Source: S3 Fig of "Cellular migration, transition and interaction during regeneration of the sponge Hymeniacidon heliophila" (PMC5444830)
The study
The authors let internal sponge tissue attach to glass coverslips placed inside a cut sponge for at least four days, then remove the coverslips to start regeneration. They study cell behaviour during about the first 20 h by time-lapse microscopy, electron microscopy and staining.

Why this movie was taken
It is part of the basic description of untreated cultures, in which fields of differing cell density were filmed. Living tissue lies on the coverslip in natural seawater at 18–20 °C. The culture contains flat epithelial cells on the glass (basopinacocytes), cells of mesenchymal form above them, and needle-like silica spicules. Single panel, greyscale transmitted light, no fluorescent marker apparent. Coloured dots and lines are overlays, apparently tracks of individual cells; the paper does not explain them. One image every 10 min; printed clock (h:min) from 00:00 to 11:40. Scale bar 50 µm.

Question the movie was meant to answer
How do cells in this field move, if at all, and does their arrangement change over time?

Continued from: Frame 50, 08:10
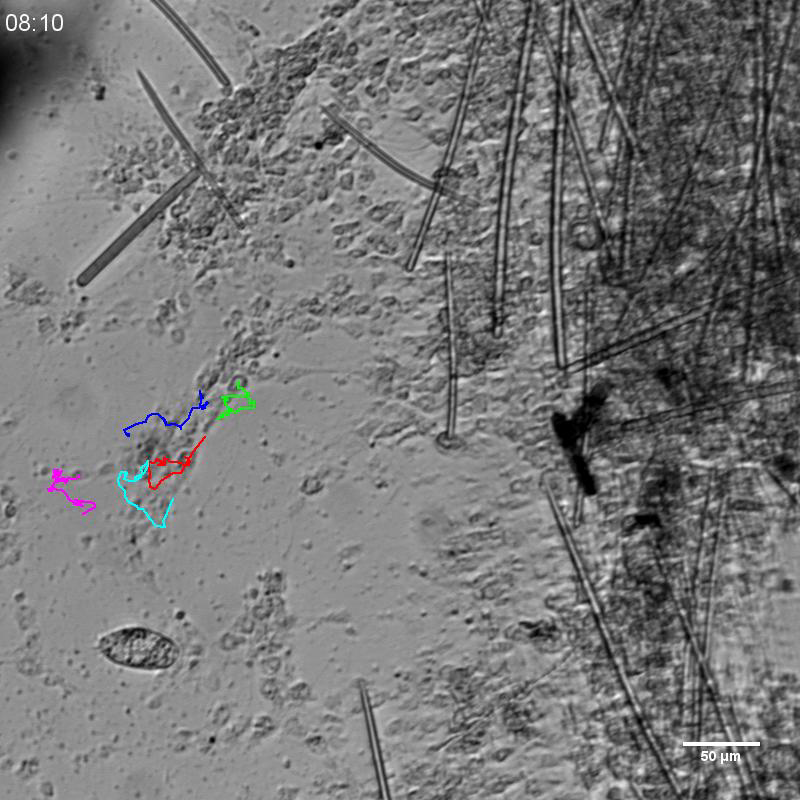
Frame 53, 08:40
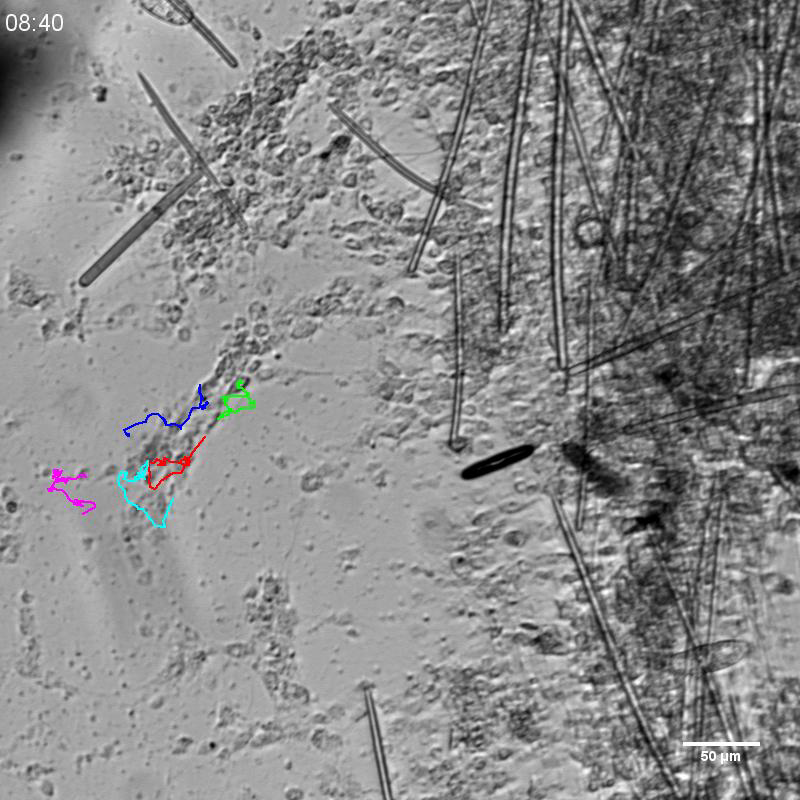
The sponge's cells are still gathering into clusters and strands. Near the curved spicule, the compact band of rounded cells stands out more clearly beside the smooth patch, and cells thin out just below it as well. No mass drifts over them now, so the cells are probably moving away by themselves, although sharper focus exaggerates the contrast. The row linking the line of cells to the thick tissue also looks more continuous. Inside the thick tissue, a clear gap roughly 25 µm across opens beside a spicule from about 08:10, as if tissue were parting there; a forming water space and a tear under tension would look the same.

Several spicules along the margin, and the tip of the curved one, creep about 4–6 µm toward the thick tissue, while the thick sparse-side spicule hardly moves. This fits weak traction shared within that patch. A spicule beyond the cluster moves about 16 µm away from it, more sideways than lengthwise, so carrying or traction is more likely than simple sliding.

The spindle cell at the thin spicule's tip contracts from a disc to a small angular profile, yet stays attached. Marked cells advance at most about 5 µm.

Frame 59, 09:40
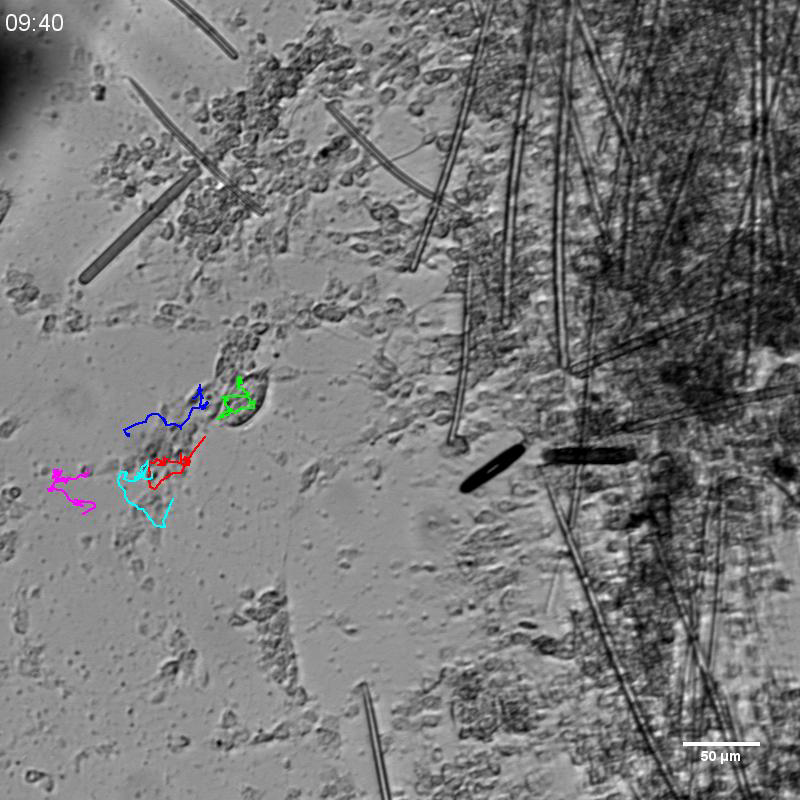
Inside the thick tissue, cells and matrix are probably flowing past the skeleton. The ring-shaped profile moves about 18 µm along the margin at a steady 0.3 µm/min, while the long spicule beside it stays put. It is therefore not fixed to that spicule as its earlier shared movement suggested, though its identity remains unclear.

In the sparse-side cluster, the thin spicule pivots about 10° around its middle, its two ends moving opposite ways, while the thick spicule beside it barely shifts. Uneven traction by the surrounding cells would turn it like this. The thin marginal spicule also tilts by about 4° around its lower tip, where the attached spindle cell has moved round to the opposite side and rounded up again.

The isolated clump below the tracks tightens into a wedge with a straight edge, possibly under tension. The row I called more continuous at 08:40 condenses into clumps with gaps between them but keeps its place, so its cells are probably drawing together rather than leaving. The belt between it and the tracks' upper cluster is now more than one-third bare. Marked cells barely move; the large oval over one track is a passing protist.

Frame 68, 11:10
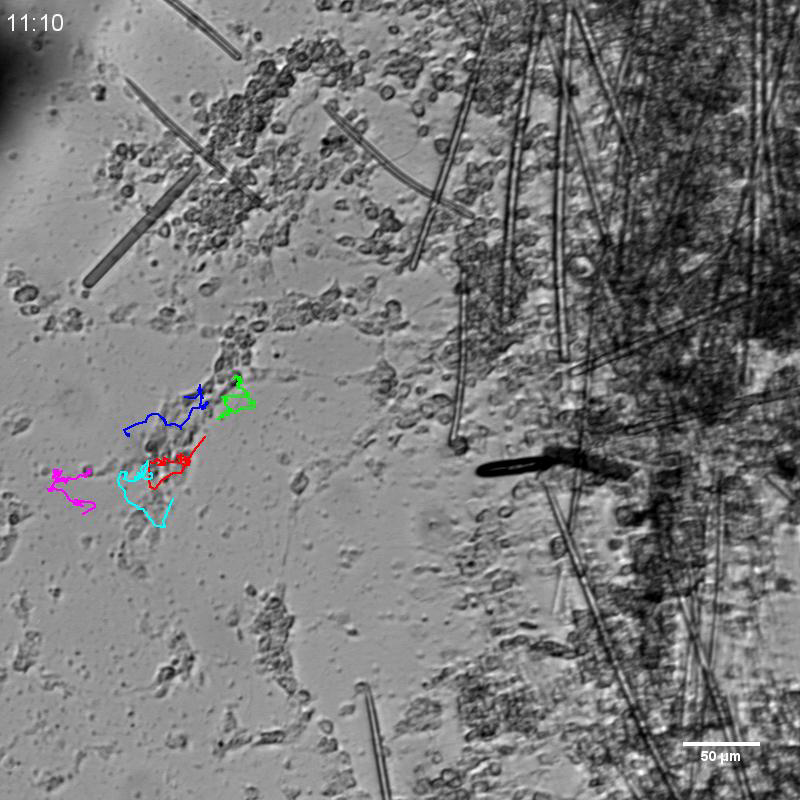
Most of the sponge's single cells are now settled, while local reorganisation goes on. In the sparse-side cluster, rounded cells line up as a compact arc along the edge of the smooth patch beside the curved spicule. This supports cells gathering along a border rather than dispersing, although sharper focus also strengthens their outlines. The clumps in the row toward the thick tissue compact too.

Not everything has stopped. At the margin, a rounded body about 13 µm across wanders around a crossing of two spicules from about 09:50, shifting up to 17 µm in 10 min and passing from one side of a spicule to the other. It outpaces every marked cell, so it may be an unusually motile mesenchymal cell or a protist.

An angular cell above the wedge draws in to a compact body with a fine tail pointing at it, perhaps a retraction fibre or a strand under tension. The wedge's edge is less straight now, so the evidence for tension there weakens.

The ring-shaped profile creeps a few micrometres toward the sparse sheet by about 10:20 and then stops, so the flow I inferred at 09:40 was not sustained. Most spicules shift only a few micrometres, as if traction is nearly balanced. Marked cells add only short back-and-forth steps.

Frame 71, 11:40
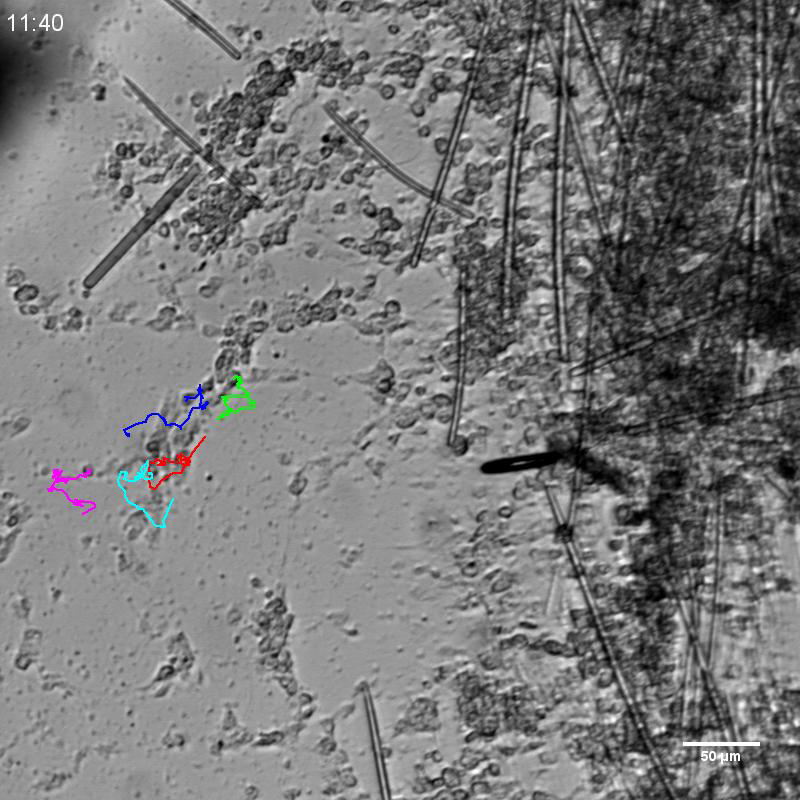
The sponge culture has reached a quiet stage: marked cells no longer make headway, and the skeleton is almost still. Marked cells stay essentially where they were, and the ring-shaped profile and neighbouring spicules hold position within a few micrometres. This agrees with traction now being nearly balanced, although stronger adhesion would also restrain movement.

Small local changes continue. A clump between the row and the thick tissue looks more compact, with faint strands radiating from it, as if cells are drawing together. The rounded body that had been wandering at the margin leaves its place beside a spicule after 11:20 and sits on the crossing of two spicules from 11:30, darker there; it moved in by itself, so settled debris is unlikely, but sponge cell and protist cannot be told apart. The spindle cell remains attached at the thin spicule's tip, more than six hours after it reached it.

Over the whole movie, cells first crawled singly, most of the marked ones outward, then edged back and mostly settled as neighbours gathered into clumps and strands. Meanwhile the thick tissue spread outward until about 07:00 and then halted. The density gradient persisted but became sharper and patchier.

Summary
Sponge tissue can reorganise through crawling single cells, adhesion between cells and traction on the skeleton. Here mesenchymal cells probably move above a barely visible basopinacocyte sheet. At 00:00 the sparse side held fairly evenly scattered cells beside thick, spicule-rich tissue. Until about 03:00 marked cells crawled singly, at up to 0.8 µm/min, pausing and turning; four of five ended farther from the thick tissue. From 03:30 to 07:00 all five edged 6–19 µm back toward it, then mostly stepped to and fro. A spindle-shaped cell crawled to a thin spicule, touched its tip at about 05:00 and stayed attached to the end. The thick tissue's dense edge and a ring-shaped profile inside it moved some 60–70 µm over the sparser sheet by 07:00, and the edge then nearly halted, while spicules slid or pivoted in local groups. Gathering began early: a clump formed below the tracks by about 03:00, a belt of the sheet started to empty at about 05:00, a line of cells appeared by 06:00, and compact clusters with bare patches followed from 07:40. At 11:40 the gradient remained, but sharper and patchier. Contractile force and adhesion were not measured.

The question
Answered in part. Cells do move: the tracks show individual crawling at 03:30 and progressively less headway at 06:00, 08:10 and 11:40. Net displacement over the movie is only about 15–43 µm, because the paths turn back. The arrangement clearly changes: the belt between the tracks and the upper cluster is fully occupied at 04:30, about one-eighth bare at 05:30 and over one-third bare at 09:40, as cells condense into lines and clumps. The thick tissue also spreads and darkens. Stage drift is too small, at about 1–2 µm, to explain this. Five hand-picked tracks cannot represent the field or prove a shared direction, and the cells forming the clusters were mostly untracked. Sharper late focus exaggerates outlines, and cell types, layers and the causes of slowing cannot be identified.

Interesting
1. Slowing accompanies clustering, and several tracks end in or beside the line of cells. New cell–cell adhesion may hold cells, as in sponge reaggregation; fine threads trailing from one clump suggest that cells also retract from the glass. Clustering is fairly certain, its cause uncertain; failing health could also round and slow cells. Test by tracking all cells with a viability dye, then reducing calcium or blocking aggregation factor.

2. A crawling spindle cell meets a spicule tip at about 05:00, then passes from rounded to disc, angular and round again without leaving it for over six hours, while that tip acts as a pivot (06:00–07:00). In a freshwater sponge, transport cells carry spicules and basopinacocytes cement them (PMC6322483). The lasting contact is certain; whether this cell anchors or carries the spicule is a guess. Test with nuclear and membrane dyes, and by removing the cell with a laser.

3. The thick tissue flows outward past long marginal spicules for seven hours and then stops, while lone spicules in the sheet move inward. Opposite movements rule out drift; whether spreading, contraction or carrier cells drive them is unclear. Test by labelling actin and membranes, measuring substrate strain and inhibiting actin or myosin.

